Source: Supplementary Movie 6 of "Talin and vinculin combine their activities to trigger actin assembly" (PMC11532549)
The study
The authors use purified talin and vinculin, two focal adhesion proteins that are normally autoinhibited, and ask how their complex acts on actin filaments. TΔ1ΔAI is talin lacking its autoinhibitory region and one helix of R1, so that a vinculin binding site is exposed; V1ab4 is vinculin mutated to release the head-tail contacts.

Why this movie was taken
It is one of several three-colour TIRF movies following both proteins and single actin filaments in real time. There are no cells. Pre-mixed TΔ1ΔAI (10 nM, Alexa594) and V1ab4 (50 nM, Alexa647) were immobilised non-specifically on PLL-PEG-coated glass, then 0.8 µM actin (5% Alexa488) was added. Panels, left to right: TΔ1ΔAI, V1ab4 and actin, each in grey, then the merge (label colours: talin red, vinculin cyan, actin green). The printed clock runs from 0 to 1170 s over 40 frames, about 30 s apart if evenly spaced. A scale bar is drawn; its length is not stated.

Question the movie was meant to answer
What, if anything, happens between actin filaments and a surface-bound spot of talin and vinculin over time?

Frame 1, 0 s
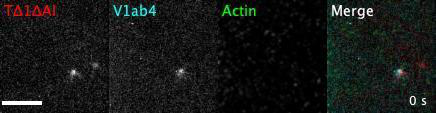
Talin and vinculin, the proteins that couple integrins to actin in focal adhesions, are here reduced to a complex on glass facing actin alone. In cells both are normally autoinhibited: talin folds on itself and buries its vinculin-binding helices, while vinculin's head masks its actin-binding tail. Force on talin is thought to expose those helices. Here mutations replace that step, so TΔ1ΔAI offers a site to the head of V1ab4, whose tail should be free for actin; talin's rod has actin-binding sites too.

The complex is already assembled before any filament is visible: one bright talin spot coincides with a vinculin spot, as expected from pre-mixing, and probably holds several molecules of each. A fainter talin spot nearby has no clear vinculin partner, so it may carry little or none. Actin shows only dim specks, perhaps monomers or short oligomers near the glass, with no enrichment at the complex. At 0.8 µM, actin is above the critical concentration known for barbed ends, but spontaneous nucleation is slow, so filaments should appear gradually. The test is whether the spot then ignores them, captures their sides, holds or caps an end, nucleates new ones, or gathers several into a bundle.

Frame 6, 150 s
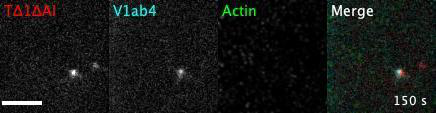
The talin-vinculin complex stays intact and has not yet engaged a filament. Over 150 s its two signals remain together at the same place with no lasting loss of brightness, so the proteins neither separate nor leave the glass in detectable amounts. The fainter talin spot also persists, still without clear vinculin, which makes it a possible internal comparison.

Actin remains in its lag phase: its specks differ from frame to frame and none lengthens into a filament, as expected if monomers or short, unstable oligomers only briefly visit the surface. No single frame shows a distinct actin spot at the complex, but the average over these 150 s is slightly above that of empty glass there, so a few subunits may already be binding. From known rates, a free barbed end at 0.8 µM actin should add roughly 8 subunits per second, or about 3 µm in 150 s, long enough to see. The complex has therefore not started a freely growing filament here, which argues against rapid, potent nucleation. Slow nucleation, or a few subunits held in a capped seed, remains possible. Capture and bundling are still untested, because no filament has arrived.

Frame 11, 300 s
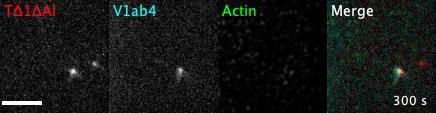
The talin-vinculin complex is probably gathering a little actin, although no filament grows from it. Averaged over 180 to 300 s, the actin signal at the complex is about twice its value over the first 150 s and stronger than anywhere sampled on empty glass, and 300 s is its strongest frame so far. Talin and vinculin brightness do not rise with it, so leakage of their dyes is unlikely to explain the gain. A few subunits or a short oligomer bound by vinculin's exposed tail or by talin's rod would give this weak, fluctuating signal.

Elsewhere actin is still in its lag phase: specks come and go, but none lengthens. Five minutes without a filament strengthens the case against rapid nucleation by this complex, while slow nucleation or a small capped seed remains possible, now with some actin there to form it. The fainter talin spot still lacks clear vinculin and shows no actin excess. This is a first difference between the two spots, but the fainter one also holds only about half as much talin, so vinculin need not be the cause.

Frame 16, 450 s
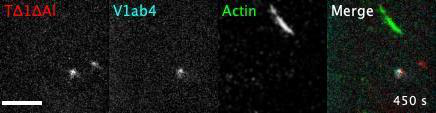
Actin has left its visible lag phase, but this filament did not start at the talin-vinculin complex. Nothing filamentous is present at 390 s. By 420 s a filament already a large part of a scale bar long lies well away from the complex, and at 450 s it still ends nearly a scale bar short of it. At the usual 8 subunits per second, 30 s of growth adds only about 0.6 µm, so it probably formed in solution or beyond the field and drifted into the TIRF layer.

The filament is loosely held: blurred and uneven at 420 s, it is straighter and turned to a new angle by 450 s, as expected for thermal motion without a firm anchor. It carries no detectable talin or vinculin.

The complex remains intact and keeps the weak actin signal seen earlier. That signal persists from 330 to 450 s and is strongest at 360 s, while the faint talin spot shows none. The complex therefore probably retains a few actin subunits, but nothing elongates from them, so recruitment here has not become filament growth. Capture of the arriving filament can now be tested.

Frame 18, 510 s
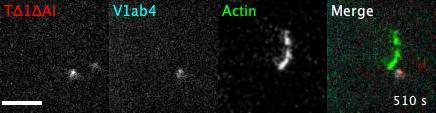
The actin filament has drifted to the talin-vinculin complex but has not visibly been captured. Both of its ends shift the same way, by more than half a scale bar between 480 and 510 s, so the whole polymer is diffusing near the glass. Its new kink and curve, with beaded brightness, fit thermal bending, with segments moving in and out of the evanescent field.

A dim gap, probably a sparsely labelled stretch, serves as a mark on the filament. It stays about 0.6 scale bar behind the leading end, while the part trailing it lengthens from about a quarter to nearly half a scale bar between 450 and 510 s. The leading end is therefore not growing measurably, and the trailing part is either elongating or settling into the TIRF layer.

At 510 s the leading end lies about a quarter of a scale bar from the complex, without clear overlap, and one close approach could be chance. The complex's weak actin signal is at background at 480 s, and its vinculin is about a quarter below its earlier mean at 510 s while talin is unchanged; single frames cannot say whether either is lasting. If exposed actin-binding sites on vinculin's tail or talin's rod do grip the filament, one point should stop moving while the rest keeps swinging.

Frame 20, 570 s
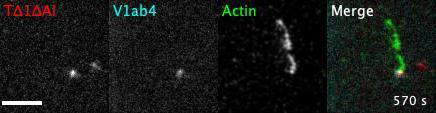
The talin-vinculin complex has probably captured the actin filament by one end. That end meets the complex at 540 s and is still there at 570 s, although the polymer had been moving half a scale bar between frames. The rest swings only modestly and bends near the contact, as expected for a flexible tether. Exposed actin-binding sites on vinculin's tail or talin's rod could provide the grip, though two frames cannot exclude a chance stop.

The filament also lengthens, from about one scale bar to nearly one and a half. The dim gap stays at the same distance from the held end, as it did before contact, while the far side roughly doubles, so subunits are probably adding at the free end. If so, the free end is likely barbed, since pointed ends barely grow near their critical concentration of about 0.6 µM (PMC4375888), and the held end pointed. The alternative is that the gain is filament settling into the TIRF layer, and that the held end is a barbed end already blocked before it arrived.

Talin and vinculin stay confined to the contact. Vinculin remains dimmer than before 480 s while talin does not, through loss of some vinculin or bleaching.

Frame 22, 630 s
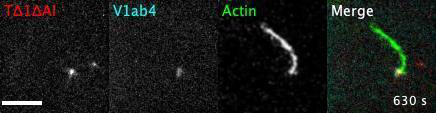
The talin-vinculin complex keeps its grip on the filament end, so capture is now much more likely than a chance stop. That end has stayed at the complex in every frame since 540 s. By 630 s the free end has swung by nearly half a scale bar and the filament arcs sharply close to the contact. A small anchor that holds one end while thermal motion bends the rest would give this shape.

The filament still lengthens, but more slowly than before 570 s, and the gain almost stops between 600 and 630 s. The dim gap stays at about the same distance from the complex while the far segment lengthens by about a sixth, which again favours a free barbed end and a held pointed end. The slowing is not expected of a free barbed end, so part of the earlier gain was probably polymer settling into the TIRF layer. By 630 s the filament is smoother and brighter, probably because more of it lies steadily near the glass; a second, aligned filament is possible but not resolved. Talin and vinculin do not detectably spread along the actin.

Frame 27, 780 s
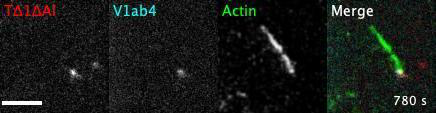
The talin-vinculin complex still holds the same filament end, and growth is no longer evident. That end meets the complex in every frame while the rest swings from bent to nearly straight, repeatedly hinging near the dim gap. Segments on both sides stay connected in position and move together, so the gap is probably a flexible or sparsely labelled stretch within one polymer; end-to-end filaments remain possible.

Visible length peaks near 690 s, then falls back to slightly below its 630 s value. A free barbed end at the usual rate would have added about 3 µm, so either the tip lifts out of the TIRF layer, or growth there is slow. This weakens my earlier assignment: the complex may instead hold and cap the barbed end, as vinculin's tail is known to do (PMC3635976), leaving a slow pointed end free. The gap's steady distance from the complex shows no detectable insertion at the contact, which fits both, though that distance was steady before contact too, so any block on this end need not have begun with capture.

Other short actin pieces appear, just beyond the tip at 720 s and farther away at 750 and 780 s, and remain uncaptured.

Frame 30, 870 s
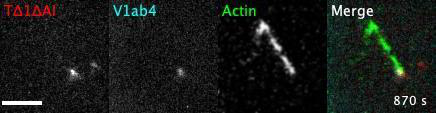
The talin-vinculin complex still holds its filament end, while actin at the far end now turns back sharply. At 810 s the distal part is thin and curved, and a dim, blurred actin stretch lies beside it without a visible link. By 840 s a dim limb reaches that side from the tip, and by 870 s the junction is a bright hook, with the limb reaching perhaps half a scale bar.

Because separate actin was already there at 810 s, and the tight turn is costly for a single actin filament, a second mobile filament that has met the tip is at least as likely as one polymer folding back on itself. The extra brightness at the hook fits two filaments overlapping, or a tip that doubles over.

If the limb is continuous, the plateau seen at 780 s was partly lost visibility rather than arrested growth, which would weaken barbed-end capping. If it is a second filament, the plateau stands. The dim gap keeps its distance from the complex, so no insertion is detectable there. Talin and vinculin remain at the contact and do not appear at the hook.

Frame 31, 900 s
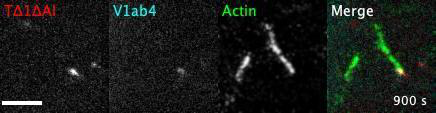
The talin-vinculin complex keeps its grip on the filament end, while the far hook comes undone within 30 s. By 900 s the tethered polymer has a thin, uneven tip, and its visible length is slightly shorter even without counting the lost limb. A separate actin piece, about two-thirds of a scale bar long, now lies nearly a scale bar from that tip, with no visible link.

The piece is probably a second filament that met the tip and drifted off, though it could be a fragment broken at the tight bend, or the distal part of the same polymer with its connecting loop above the TIRF layer. It is too long for 30 s of new growth, so it was already polymerised.

Its separation favours two filaments over one settling onto the surface, and so takes little away from the length plateau. The dim gap keeps its distance from the complex, so insertion there remains undetected. The loose piece carries no detectable talin or vinculin.

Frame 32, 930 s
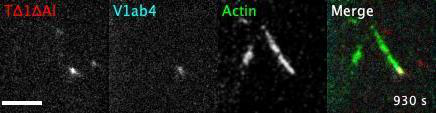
The talin-vinculin complex still holds its filament end, and the rest of that polymer relaxes from a slight bend to nearly straight. Its tip swings toward the loose actin, but its visible length stays close to the 900 s value, about one and a third to one and a half scale bars. The tether therefore still lets the filament pivot, and no growth can be measured over this interval. The dim gap again keeps its distance from the contact.

The separate actin piece moves about a quarter of a scale bar toward the tethered filament and looks shorter and more blurred, as expected for a polymer that is mobile and partly out of the TIRF layer. A third short stretch appears about half a scale bar beyond the tip and points roughly toward it. These could be visible parts of one looping filament, but the gaps between them are dark, so independent filaments remain likelier.

Talin and vinculin remain at the contact, without detectable recruitment to the loose actin. A faint talin spot near the tethered filament's distal part touches no actin and has no clear vinculin, so stray talin does visit the glass on its own.

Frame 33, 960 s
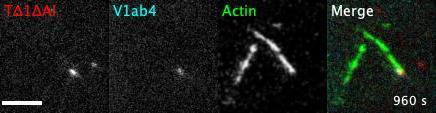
The talin-vinculin complex still holds its filament end, and the polymer swings about that contact again. The distal part turns toward the loose actin by about a quarter of a scale bar, bending at the dim gap, while the segment between gap and complex barely changes direction or length. The visible tip is slightly farther out, perhaps from growth or from its end settling into the TIRF layer, and no insertion is detectable at the contact.

The loose actin nearly doubles in visible length, to about one scale bar. By the rates used earlier this is too fast for growth alone, so a previously out-of-focus filament has probably come down to the glass. Its near end comes within about a quarter to a third of a scale bar of the tethered filament, without a visible link. The third stretch is no longer where it was beyond the tip, which weakens the looping-filament reading. Two independent filaments now seem likelier, but capture of the second is not seen, and talin and vinculin remain at the original contact.

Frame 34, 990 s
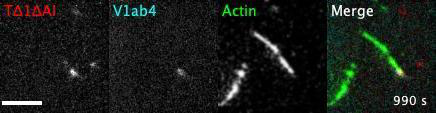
The second actin filament slides away while the talin-vinculin complex keeps its own, and this contrast is the best internal comparison so far. The loose filament shifts by roughly half a scale bar, mostly along its own axis, as expected for a long thin polymer diffusing near the glass, where lengthwise motion meets least drag. Its near end is now about two-thirds of a scale bar from the tethered filament, so their close approach at 960 s led to no visible capture or bundling. Its far end reaches the field edge, so its growth cannot be measured.

The tethered filament stays fixed at the complex, and its tip hardly moves while the middle bows slightly at the dim gap. The loose filament's independent movement further supports two separate filaments over one loop. Visible length is little changed, leaving the held end's polarity unresolved. Talin and vinculin remain at the contact, with no detectable recruitment to the departing filament.

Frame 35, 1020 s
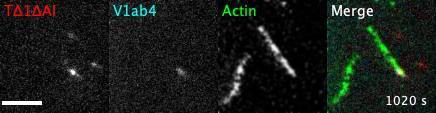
The talin-vinculin complex still holds the filament end, and the tethered polymer pivots about it, away from the loose actin. Its tip swings by roughly a fifth of a scale bar while the bow at the dim gap straightens, and its visible length stays close to one and a half scale bars. This is thermal swinging of an anchored filament, with no measurable growth; the gap's unchanged distance from the complex again shows no insertion there. The filament also looks dimmer and more beaded, probably because parts of it sit slightly higher in the TIRF layer.

The second filament does not continue sliding away. Its near end becomes visible about a quarter of a scale bar farther along, but its brightest segment shifts much less, so much of this is probably polymer settling towards the glass. It remains over half a scale bar from the tethered filament and unbundled.

A faint talin spot appears elsewhere without clear vinculin or actin, so it is not evidence of recruitment.

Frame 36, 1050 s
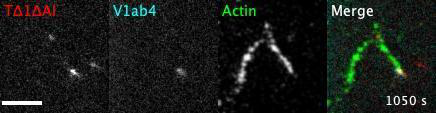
The second actin filament swings back and meets the tethered one, while the talin-vinculin complex still holds its end. The loose filament slides mostly lengthwise by over a third of a scale bar, carrying its brightest segment along, and its near end bends in to meet the tethered filament about one scale bar from the complex. Beyond that meeting point the tethered filament's distal third kinks away, but the total path keeps its former length, so neither breakage nor growth is needed.

A talin spot now lies at the junction, without detectable vinculin. It is the brightest of the transient talin spots so far, and it is not leakage from actin, since equally bright actin elsewhere gives no such signal. Talin's dimerising C-terminal actin-binding site (PMC4686655) could link two filaments. However, similar but fainter talin spots came and went on bare glass at 900, 930 and 1020 s, so one coincidence could be chance.

The arc is now nearly continuous, so one looping polymer is possible again, though the separate distal stub favours two filaments crossing. Lasting contact would support a crosslink; this is not yet bundling.

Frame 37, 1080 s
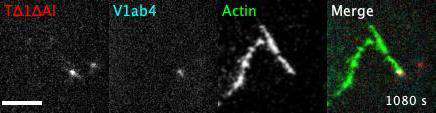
The talin-vinculin complex still holds the filament end, and the rest of the tethered polymer springs straight, losing the distal kink it had at 1050 s. Its tip now runs nearly half a scale bar past the meeting point as one continuous line. This favours two filaments over a single looping one. The length remains close to one and a half scale bars, with the dim gap unmoved, so neither growth nor insertion at the contact is measurable.

The second filament's near end stays close, but a narrow dark gap now separates it from the tethered one, and its brightest segment has slipped back slightly along its axis. The talin spot at the junction has faded to about a third of its brightness, leaving a dim trace at the same place, on the tethered filament. Some talin probably unbound, left the TIRF layer or bleached. Talin fading as the filaments part fits a weak, brief link, but equally a chance visitor, so a crosslink is not established. Only the vinculin-bearing complex shows lasting capture.

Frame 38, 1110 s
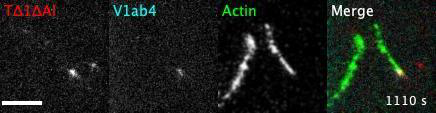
The second actin filament separates from the tethered one, while the talin-vinculin complex keeps its grip. The loose filament's near end swings back by nearly half a scale bar and now bends away from its neighbour, leaving a clear dark space. The two move independently, which further favours separate filaments over one loop and shows that the 1050 s contact made no lasting crosslink. The loose end is broad and blurred, probably because it moved during exposure or folded slightly.

The tethered filament stays fixed at the complex but bows near its middle, just beyond the dim gap. Its distal part becomes beaded and dimmer, as expected if it rises partly out of the TIRF layer. Its path is still nearly one and a half scale bars, with no measurable growth, and the gap's distance from the complex is little changed, so insertion remains undetected.

Talin and vinculin stay at the held end. No filament has reached the vinculin-poor talin spot nearby, so it is a weak control for whether vinculin is required.

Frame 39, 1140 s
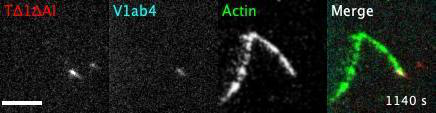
The tethered actin filament swings back into contact with the second filament while the talin-vinculin complex holds its other end. Its distal half bends over by roughly a third of a scale bar, so the pair meets about one and a half scale bars from the complex, near the tethered tip and farther out than the 1050 s contact. A different meeting point suggests chance encounters between two mobile polymers rather than one fixed crosslink.

A short stub, about a quarter of a scale bar long, projects beyond the junction. It could be the tethered tip crossing over, or the second filament's end folded aside, so it cannot be counted as growth. The junction carries no clear talin or vinculin, which argues against crosslinking by them, though a few dim molecules could be missed.

The second filament turns patchy and blurred, as expected if it moves during exposure or lifts from the glass. The dim gap stays at the same distance from the complex, so insertion at the held end remains undetected.

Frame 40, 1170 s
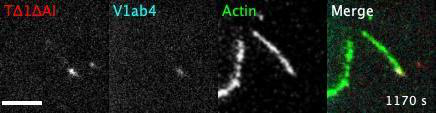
The talin-vinculin complex still holds the filament end it caught by 540 s, over ten minutes later, while the second filament separates again. The tethered polymer straightens about the complex and the loose one bends sharply, leaving nearly half a scale bar of dark space between them. The second contact was therefore also brief, and no lasting bundle has formed. The 1140 s stub is gone from the junction and may have been the second filament's folded end.

Lying straight, the tethered filament still measures about one and a half scale bars, no longer than at 630 s. A free barbed end should have added roughly 10 µm since 690 s at the usual rate. In a companion recording of this assay a tethered filament that starts to elongate keeps gaining about one scale bar every 200 s, so general actin depletion is an unlikely cause.

The arrest is best explained if the complex holds the barbed end and caps it, leaving a slow pointed end free. One observation resists this: the dim gap has kept the same distance from the held end since before contact, while the far side lengthened until about 630 s. That gain must then have been polymer settling near the glass, and the held end must already have been inactive. The movie directly shows durable end capture, but neither filament growth from this spot nor polarity.

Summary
Talin and vinculin link integrins to actin in focal adhesions. Mutations here replace the steps that release their autoinhibition, so the complex can meet actin without integrins or force. The complex was already on the glass at 0 s and stayed there. During the lag phase a weak actin signal built up at it, roughly doubling between the first 150 s and 240 to 450 s, but no filament grew from it. At 420 s a mobile filament appeared away from the complex. One end met the complex by 540 s and stayed until 1170 s, while the rest bent and pivoted, as expected for a semiflexible polymer on a small anchor. Vinculin's tail and talin's rod could both provide the grip. Visible length rose from about 0.8 scale bar at 420 s to 1.6 by 630 s, then showed no sustained gain. A folded limb at the far end (840 to 870 s) was probably a second filament. That filament met the tethered one at 1050 and 1140 s and separated each time, so no bundle formed.

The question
The talin-vinculin complex captures a filament by one end, or very near it, and holds it for over ten minutes. Frames from 540 to 1170 s show this clearly: the contact stays fixed while the free part swings (compare 570, 900 and 1170 s). The authors describe this recording as capture and barbed-end capping of an existing filament, and the arrest after about 630 s fits that, but polarity is unmarked, so the movie alone does not prove it. The filament was first seen away from the complex, so nucleation at this spot is not shown, and no release is seen. One complex and one filament, with no filament reaching the vinculin-poor talin spot, cannot show which protein is needed.

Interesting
First, the tethered filament stops lengthening although a free barbed end should have added roughly 10 µm after 690 s. In a companion recording of the same assay a filament keeps elongating by about one scale bar every 200 s, which makes depletion unlikely. Yet a dim mark stays about 0.6 scale bar from the held end from before contact onward, while the far side lengthens until about 630 s at close to that free rate. Either the barbed end was already blocked on arrival and the far side was settling near the glass, or the far end was barbed and then stalled. I favour capping with moderate confidence. Two-colour actin addition would decide polarity.

Second, the complex gathers a little actin before any filament arrives, and the vinculin-poor talin spot does not. The rise is clear only on averaging, and talin and vinculin brightness do not follow it. It may be a held oligomer that fails to elongate. The comparison spot has about half the talin, so many spots with matched talin, with and without vinculin, would test vinculin's role.

Third, vinculin at the complex falls by about a fifth to a quarter around 510 s, just before capture, and stays lower on average with a partial recovery at 720 to 870 s, while talin stays bright. Vinculin may leave or exchange, with talin and the remaining vinculin keeping the grip, but step-like bleaching of a few dyes is possible. Swapping dyes and varying exposure would test this. A talin spot at the filament crossing at 1050 s, dimmer by 1080 s, could be a brief crosslink, but similar spots visit bare glass, so confidence is low.

